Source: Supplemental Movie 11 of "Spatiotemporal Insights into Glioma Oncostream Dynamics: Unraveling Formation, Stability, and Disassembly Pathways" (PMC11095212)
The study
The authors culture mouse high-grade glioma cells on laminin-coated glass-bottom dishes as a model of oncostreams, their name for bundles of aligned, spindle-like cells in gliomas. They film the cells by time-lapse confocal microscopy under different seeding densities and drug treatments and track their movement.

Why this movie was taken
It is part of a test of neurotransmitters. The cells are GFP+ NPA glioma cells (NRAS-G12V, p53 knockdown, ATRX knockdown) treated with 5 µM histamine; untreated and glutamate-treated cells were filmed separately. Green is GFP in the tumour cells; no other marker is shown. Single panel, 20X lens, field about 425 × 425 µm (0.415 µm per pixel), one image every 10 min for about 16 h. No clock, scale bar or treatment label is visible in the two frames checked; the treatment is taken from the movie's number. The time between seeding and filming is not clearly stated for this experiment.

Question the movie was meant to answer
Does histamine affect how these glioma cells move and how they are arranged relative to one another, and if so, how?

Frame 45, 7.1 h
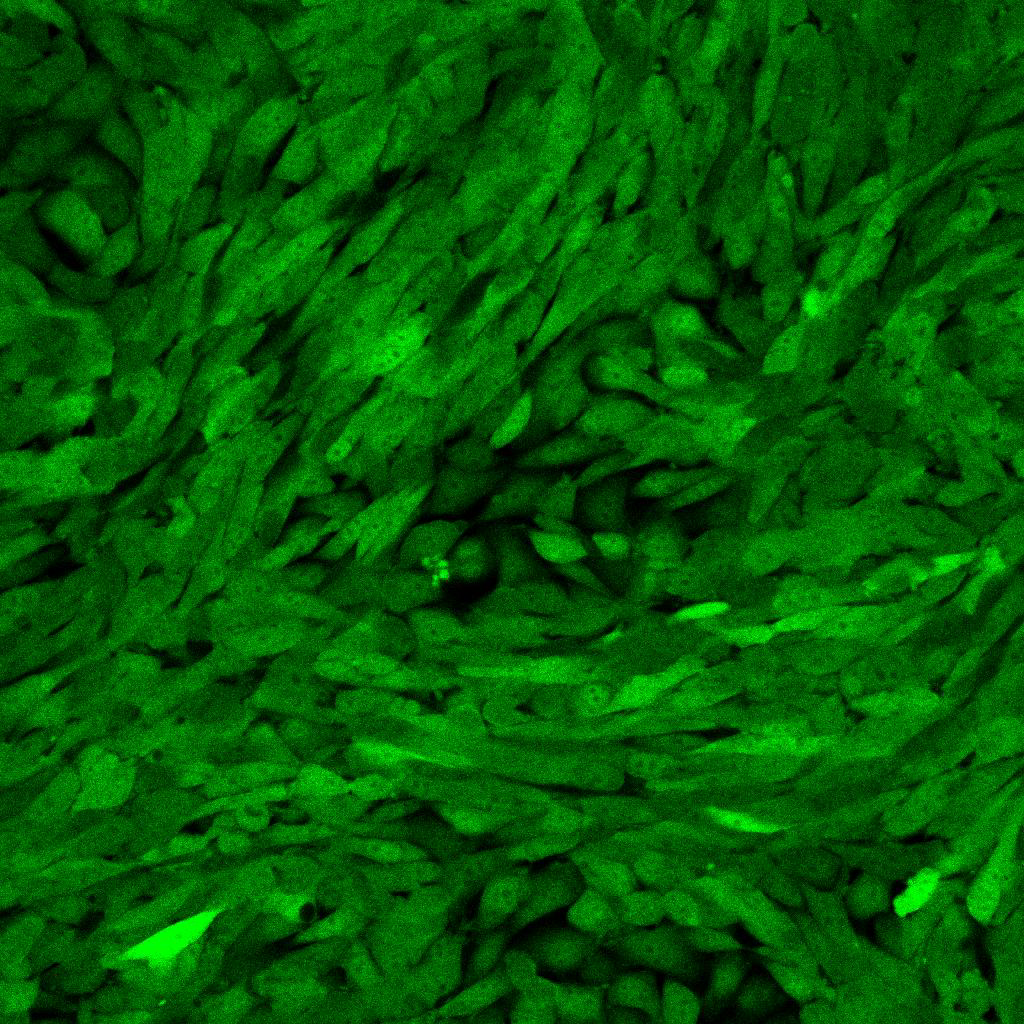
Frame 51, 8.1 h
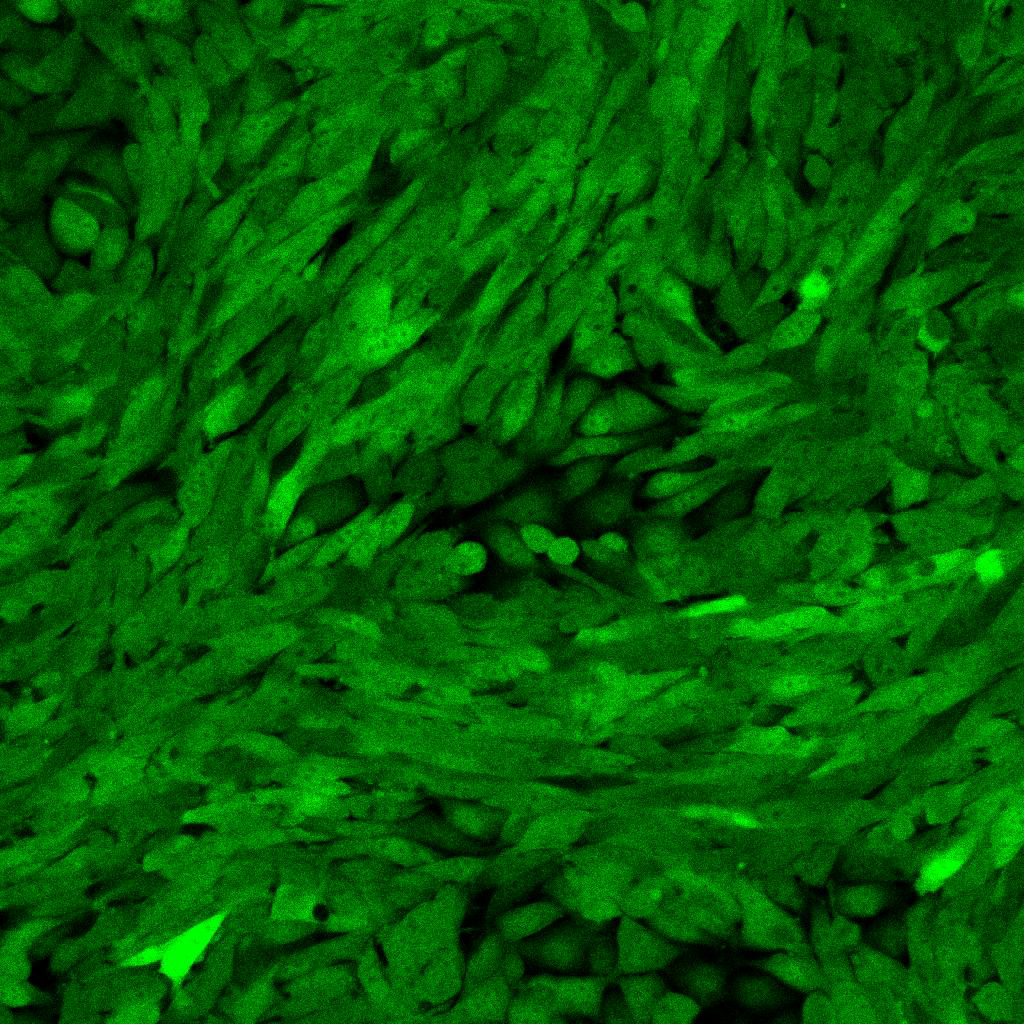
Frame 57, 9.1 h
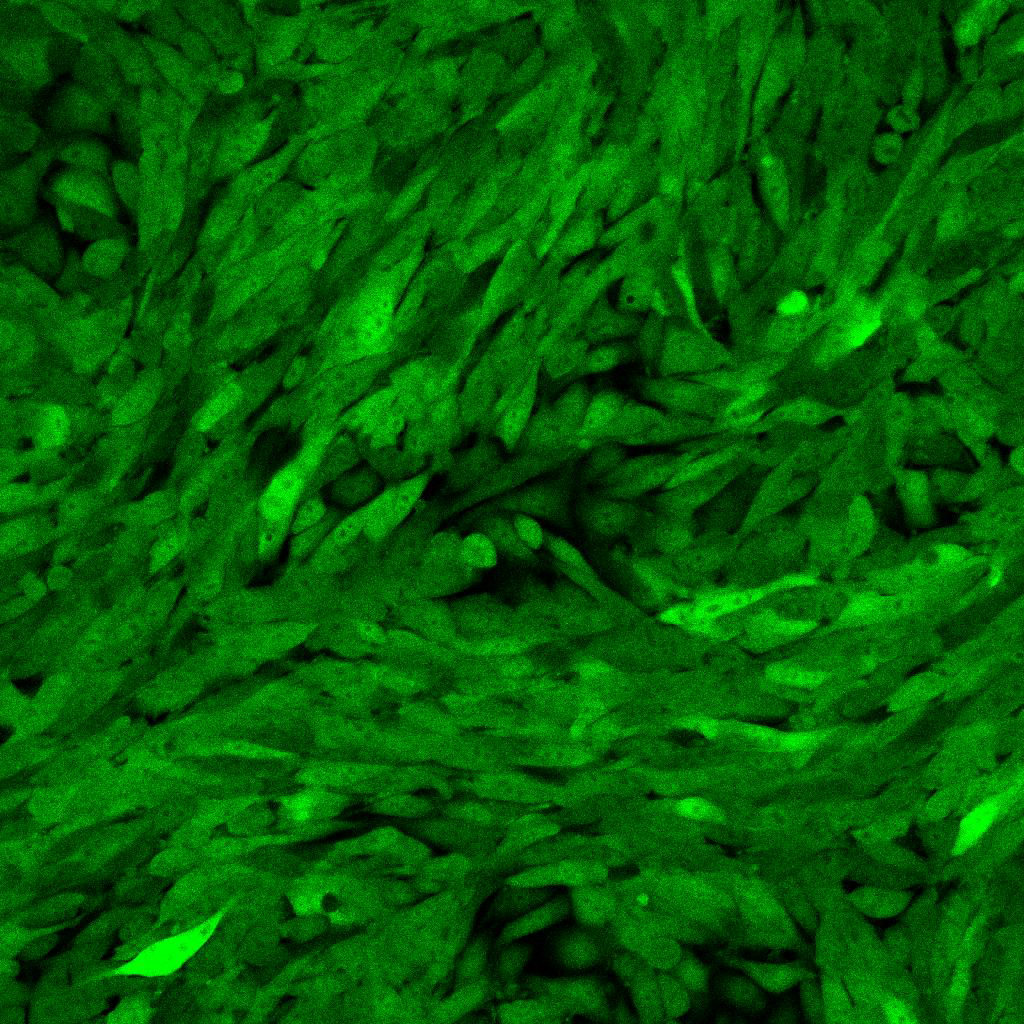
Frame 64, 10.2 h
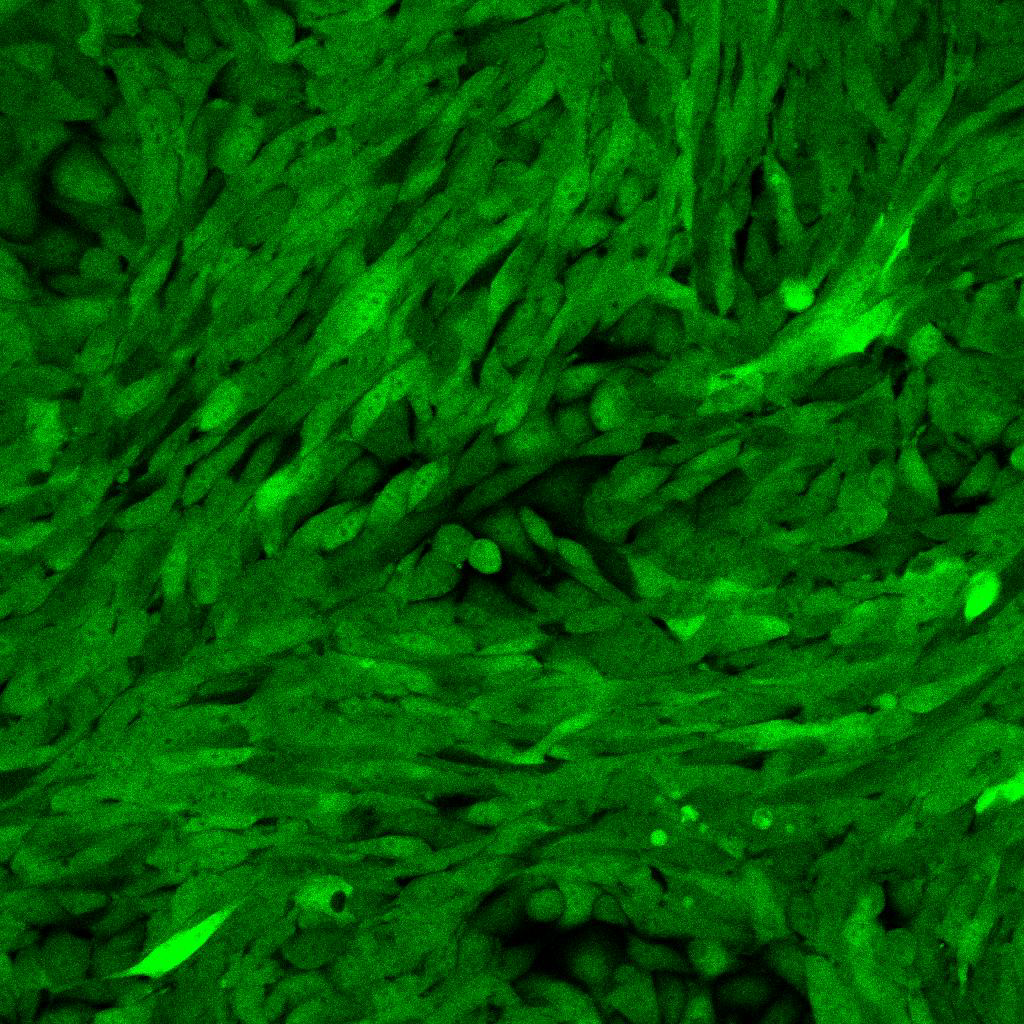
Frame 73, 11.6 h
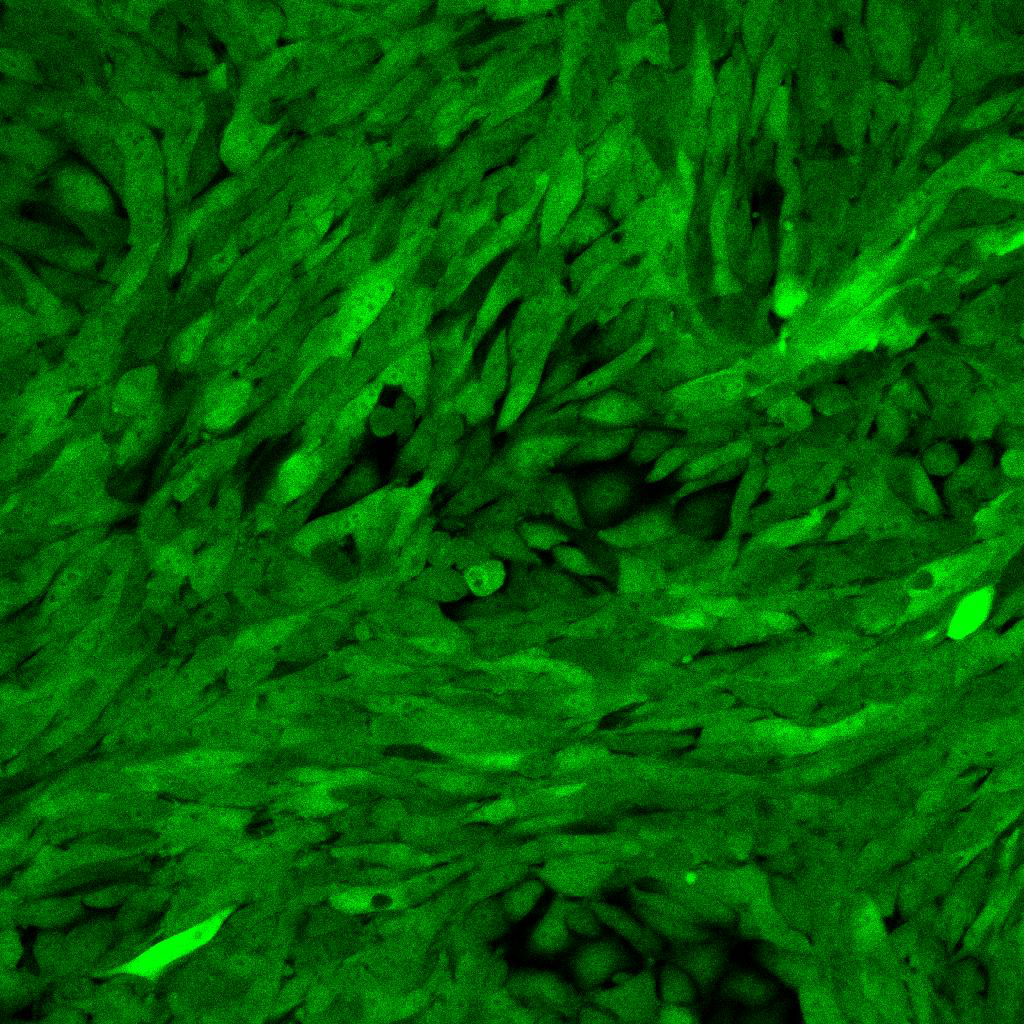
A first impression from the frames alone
The cell touching an apoptotic-looking neighbour stays round in place for about 9 h and develops a ring-like interior. Seen: when one cell breaks into beads at 6.9-7.1 h, the cell beside it is round. A round body stays at nearly the same site through 8.1, 10.2, 11.3 and 16.0 h. It becomes ring-like with a bright interior at 11.3 h and shows dark spots from 11.6 h. The later matched daughter pair lies to one side, so position favours the survivor as the ring-like body, although the identity is tentative. Known: mitotic rounding usually lasts about an hour or less, and apoptotic bodies fragment or are cleared within a few hours. Inference: the cell may have engulfed its dying neighbour or a live one (entosis-like cell-in-cell), or it may be an arrested, weakly adherent cell. The pocket reopens around it from about 14 h, so it could help keep the pocket open. The notes treat the survivor and the ring-like body as separate items.

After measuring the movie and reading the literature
Rounded glioma cell appears to swallow bright debris
One cell beside a dying neighbour stays nearly in place for nine hours; the ring seen inside it later appears when a bright body arrives about four hours after that death and then fades, which fits swallowed debris but was seen in full only once.

No z-stack, membrane, death or acid marker exists here, so whether the cell swallowed anything cannot be proved. What follows is one cell and one event.

A glioma cell sits in a loose pocket above the aligned band. Its left neighbour breaks into bright beads at frame 44. The first reader proposed that the survivor stays round for nine hours and turns ring-like, perhaps because it ate that neighbour.

The identity holds. The cell can be followed from a dim mound at frames 43-45 to the end, moving a net 6 um. The dividing pair is another cell. The shape claim is partly right: a compact sphere for about three hours, an oval later.

The ring begins abruptly. At frame 70 the cell is an even sphere; at frame 71 an 8-9 um disc, far brighter than the cell, lies in its lower left and local GFP excess more than doubles. The disc falls from 210 to 98 in an hour while the host stays near 150. A brighter rim surrounds it in 14-16 of 16 directions at frames 73-77. There is no field-wide focus jump.

This fits uptake and quenching of GFP-rich debris (0.52). Some results speak against it. The rim drops to 13 and then 11 of 16 directions at frames 79 and 82, the disc partly recovers by frame 85, and the cell's area shrinks then jumps around the arrival, which suggests z movement. I followed six other bright bodies: two faded steadily, one faded and re-brightened before a dark hole followed, three stayed bright until they left. Fading therefore occurs without being the rule, and z movement can imitate it. Overlap or passage through the plane is the main rival (0.27).

The proposed link to the first death is not supported: about four hours separate it from the inclusion. Some of its beads overlap the survivor at frames 46-47, so minor early uptake is possible.

Histamine is not needed for long rounding: one untreated cell stays round 5.7 h and one glutamate-treated cell 8.3 h. The full sequence was seen in 0 of 2 other movies screened, by an incomplete screen.

The paper reports motility and alignment only; Figure S5 gives histamine speed as not different from untreated. Astrocytes engulf whole dead cells on film (PMC3312890), so this would be a new instance of a known behaviour. A z-stack with a pH-stable second colour would settle it.

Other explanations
Body on or beside the cell, or moving through the plane (0.27, raised). For: single plane; the cell's area shrinks then jumps; later rim gap; another body re-brightened. Against: no field-wide shift, rim brighter than the disc in 14-16 of 16 directions for five frames, local fading in place.

Own nucleus re-forming after a stalled mitosis, dark spot a nucleolus (0.10). For: mottled centre at frames 52-58, later less round; spot contrast 0.57 is between the 1st (0.52) and 5th (0.69) percentile of dark minima, which include gaps. Against: a compartment 36% brighter than the cytoplasm in one interval then 33% below is unlike a nucleus; separate small dark spots in the right part of the host at frames 82-90 look like another nucleus (impression).

Entosis of a live cell (0.06). For: ring form. Against: small, already very bright, no live cell seen entering.

Fluid vacuole or macropinosome (0.03). For: two vacuolated cells in this movie, vacuoles in others. Against: the bright phase.

Other (0.02). An arrested or weakly attached state would explain the long rounding and is compatible with any of these.

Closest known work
NEAREST, opened: PMC3312890 (passages): time-lapse of astrocytes gathering and engulfing whole dead cells and debris. Same: glial-lineage cells clearing corpses on film. Different: spread normal astrocytes, injured culture, ingested cells largely stored.
PMC6695441 (passages): homotypic uptake of heat-killed cells in 21 of 21 normal tissue lines. Different: no glioma, and dead cells were added.
PMC7822940 (passages): vacuolar pH drops along with inner-cell death in cell-in-cell structures. Same: possible quenching cause. Different: pH reporter, MCF10A.
PMC5505699 (passages): mitotic rounding drives entosis. Different: the rounded cell is the one taken in.
Not opened, search entries only: PMC4609350 (homotypic internalisation by cancer cells), PMC11217441 (glioblastoma cells engulf neutrophils).
Left as new: one possible instance in GFP+ NPA mouse glioma cells, with a host that is itself rounded. My 7 searches found no paper on this, which is not proof of absence.

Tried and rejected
Ring detectors: mixed vacuoles with gaps and mitotic plates; used only for candidates judged by eye. Bright-to-dark detector: over 300 hits in this movie, non-specific, no rate claimed. Bright-body birth detector: 19, 22 and 52 candidates in histamine, untreated and glutamate; I inspected 16 per movie, most are ordinary bright cells entering the plane. It misses the focal event because the round cell was already bright there, so its zero count in other movies is weak. Late tracking clipped the dimming cell; late shape is by eye. Ring-like round cell in the untreated movie re-spread in about 30 min without a bright-to-dark change, not counted. Two ring candidates, one untreated and one glutamate, were metaphase cells. Rim test at frames 71-72 is uninformative because the disc itself is brightest.

